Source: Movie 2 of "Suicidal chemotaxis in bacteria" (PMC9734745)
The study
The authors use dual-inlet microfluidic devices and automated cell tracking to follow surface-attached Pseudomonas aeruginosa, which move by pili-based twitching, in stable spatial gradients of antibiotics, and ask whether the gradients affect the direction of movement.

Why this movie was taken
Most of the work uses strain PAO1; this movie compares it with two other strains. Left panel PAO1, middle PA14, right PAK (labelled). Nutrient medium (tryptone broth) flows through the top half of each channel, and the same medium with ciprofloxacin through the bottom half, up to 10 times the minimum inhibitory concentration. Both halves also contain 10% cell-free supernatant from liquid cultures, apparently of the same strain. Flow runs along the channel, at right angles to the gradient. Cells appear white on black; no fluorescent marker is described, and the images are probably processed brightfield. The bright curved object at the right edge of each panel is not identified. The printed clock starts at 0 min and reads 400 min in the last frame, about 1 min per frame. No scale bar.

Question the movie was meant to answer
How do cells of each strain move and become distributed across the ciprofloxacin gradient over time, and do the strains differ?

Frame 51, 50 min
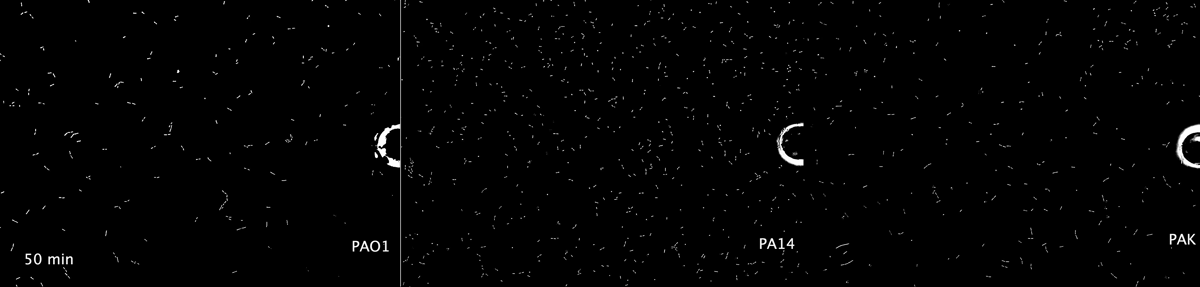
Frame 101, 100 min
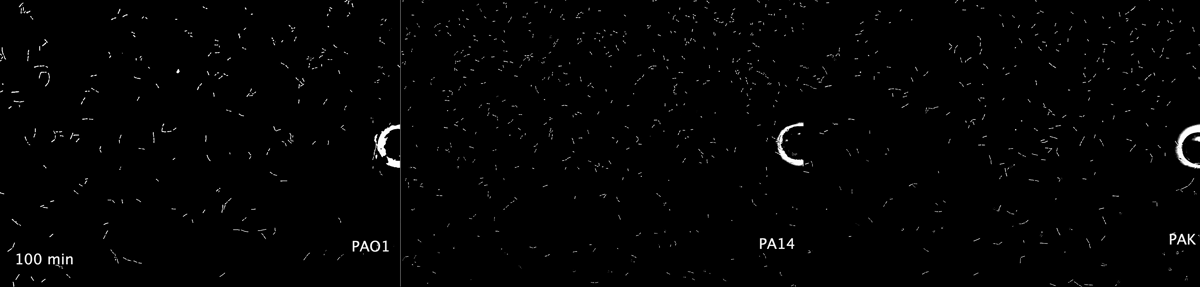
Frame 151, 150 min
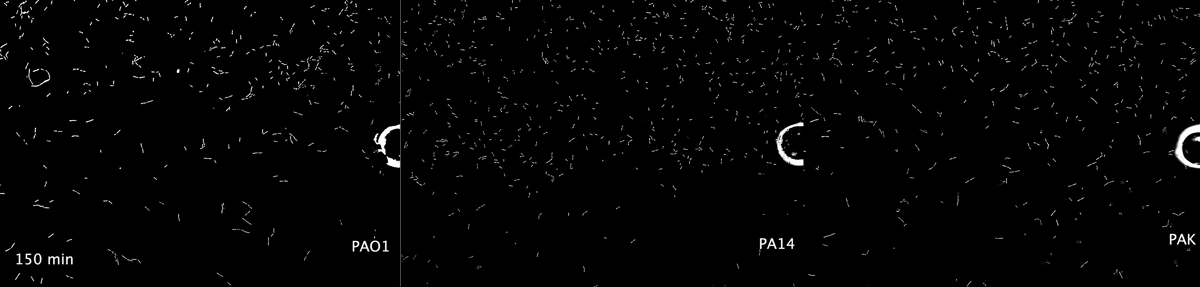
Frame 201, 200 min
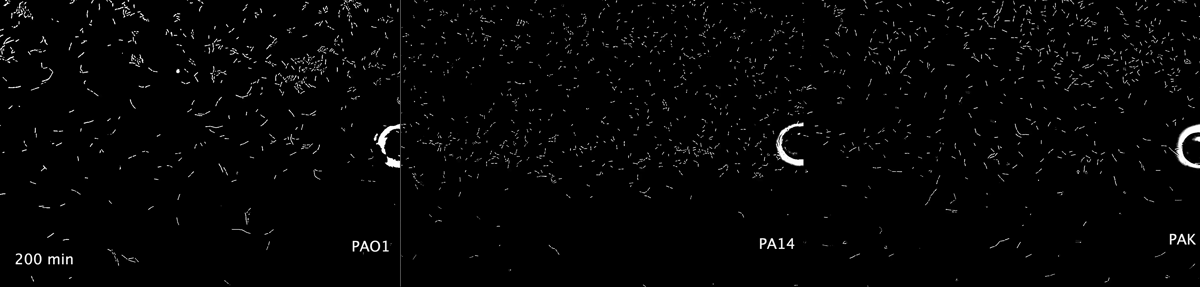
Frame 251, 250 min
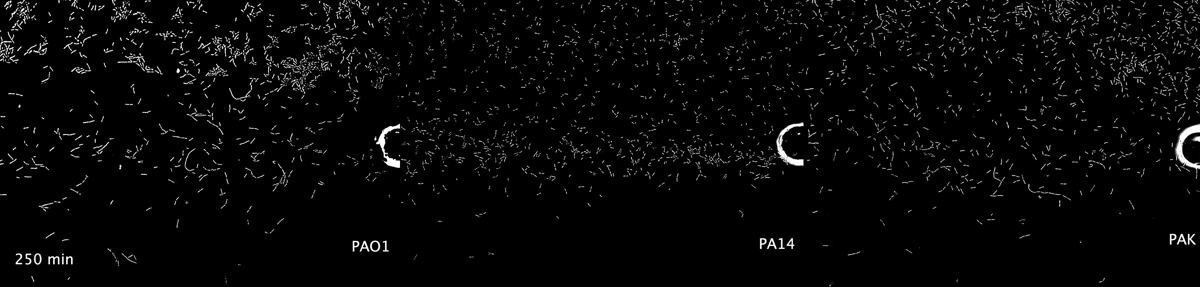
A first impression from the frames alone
Bias toward ciprofloxacin appears only after 100-250 min, long after a diffusive gradient between flowing streams should be established. The notes' tracks show no clear bias in the first 100 min. Bias appears at 100-150 min in PAO1 and PA14, and at 200-250 min in PAK, which had lost about 40% of its attached material early. A small molecule in steady laminar flow should reach its profile much sooner, so the delay probably belongs to the cells or to something they make. One possibility is slow maturation of surface sensing and Pil-Chp competence, or damage that primes the response. Another is a secondary gradient: growing cells change the drug-free side while damaged or lysing cells release products on the drug side. The late onset in the strain that was sparse at 50 min hints at dependence on density or history, but three strains cannot establish that.

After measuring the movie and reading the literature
Bacteria turn toward antibiotic only after a delay
Surface-crawling Pseudomonas of two strains show little or no preference at first and head toward ciprofloxacin only after about one to three hours, a delay that the paper itself reports and plots and that is unlikely to reflect slow formation of the drug gradient.

First, what is missing: no movie times the gradient with dye, turns the drug on late, or applies lysate. The mechanism of the delay is untested.

Pseudomonas pulling itself over glass with pili eventually heads toward ciprofloxacin. I re-tracked three strains, scoring 20-minute moves by where each began so that unequal crowding could not mimic steering. The delay holds in two of three strains. Mid-channel moves toward/away from drug went from 62/41 in the first 100 min to 223/59 after 150 min in PAO1, and from 42/49 to 208/109 in PA14; both changes exclude zero. PAK had six early moves, so its onset cannot be judged, and its lag behind PA14 is not significant. PA14 changes near 50 min, earlier than claimed. Early PAO1 is not perfectly random, and its 50-100 min window already leans toward drug (24/12).

The delay recurs in Movies 1 and 3 but not in the ciprofloxacin panel of Movie 4, which is biased early (69/42) and erratic. Fig S2 likewise has two early points near 2.

Slow gradient formation is unlikely. At 150-300 min PAO1 moved 168/48 with spent medium on both sides, but 34/37 and 127/101 in two movies without it. These are separate experiments, yet the paper's paired curves agree. Spent medium should not change how fast the drug diffuses. Both spent-medium-gradient panels also show steering in the first two hours (38/73, 47/120), so PAO1 can steer early.

That leaves some drug-specific conditioning, tolerance or survival of responders, or a secondary gradient. Longer cells did not steer better and in one band steered worse, which speaks against simple damage priming. Density remains confounded: the densest strain here starts first, but sparse PAO1 matches it, and the most crowded other movie starts last. The authors opposed nutrient and supernatant gradients and still saw movement toward drug, yet leave a secondary effect possible.

The source reports the delay in words and in Figs 1D, 2, S2, S4, S6, S10, S12 and S13, discusses secondary gradients, calls the delay labile, and tried switching the gradient. S4 is this very experiment and shows PAK rising after PA14. The only residue is that strain difference, unexplained there and unproven here. Correct in part, already published, low interest.

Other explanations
Slow drug-gradient formation: ~5%. Against: rapid steering in other gradients and the spent-medium effect, both from other experiments; mean flow 42.3 µm/s crosses ~400 µm in ~10 s (calculation). Never imaged over time in this movie.
General surface-sensing or Pil-Chp maturation: ~7%. PAO1 moves and steers early to other cues; not tested for PA14 or PAK.
Secondary gradient of nutrients, products or lysate: ~15%. Authors opposed it with tryptone and supernatant gradients and found bias tracks the modelled drug gradient, but leave it open; lysate untested.
Density or history: ~5%, not excluded. For: within Movie 2 the densest strain, PA14 (687 initial detections), starts first. Against: PAO1 is sparsest (137) yet indistinguishable from PA14 at 50-150 min (50/26 vs 49/25, difference 0.01 [-0.15, 0.16]), and Movie 3 with 520 starts last, Movie 1 with 235 between. Strain and medium are confounded; counts include flicker.
Sampling alone: ~3% for PAO1 and PA14 (late-early intervals exclude zero); cannot be excluded for PAK (6 early segments).

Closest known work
PMC9734745 (source, opened): same delay, same cells, same controls; nearest. 
PMC11371657 (opened, passages): twitching cells reverse quickly after chemoattractant gradients alternate; same machinery, no hours-long delay described in passages read; succinate, not antibiotic. 
PMC6910820 (opened, passages): directed exploration toward S. aureus begins ~4-6 h into coculture; source growth confounds timing. 
PMC12632253 (opened, passages): review suggesting a stress-like pili response to antibiotics and peptides; delay not mentioned in passages read. 
PMC5385500 and PMC13059710: search abstracts only; leads (rising pilus activity after surface arrival; E. coli swarm avoidance). 
Left as new: only the unexplained PA14-PAK timing difference, already visible in S4 and not significant in my tracks.

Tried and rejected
First tracking (high threshold, mean-position bins) gave few PA14/PAK tracks and PAO1 ratios up to 16; replaced. Cell size as a predictor of steering: no positive effect, negative in one band. Wider PAK band: unstable change point 320-340 min, p=0.11. PAK later than PA14: not significant. Movie 4 ciprofloxacin panel: 1.64, 1.32, 1.59, 1.21, 0.88, 1.70, 1.21 per 120 min, no onset; S13 is also noisy. No no-drug movie exists as a matched null; Fig 1C is the only no-drug control.

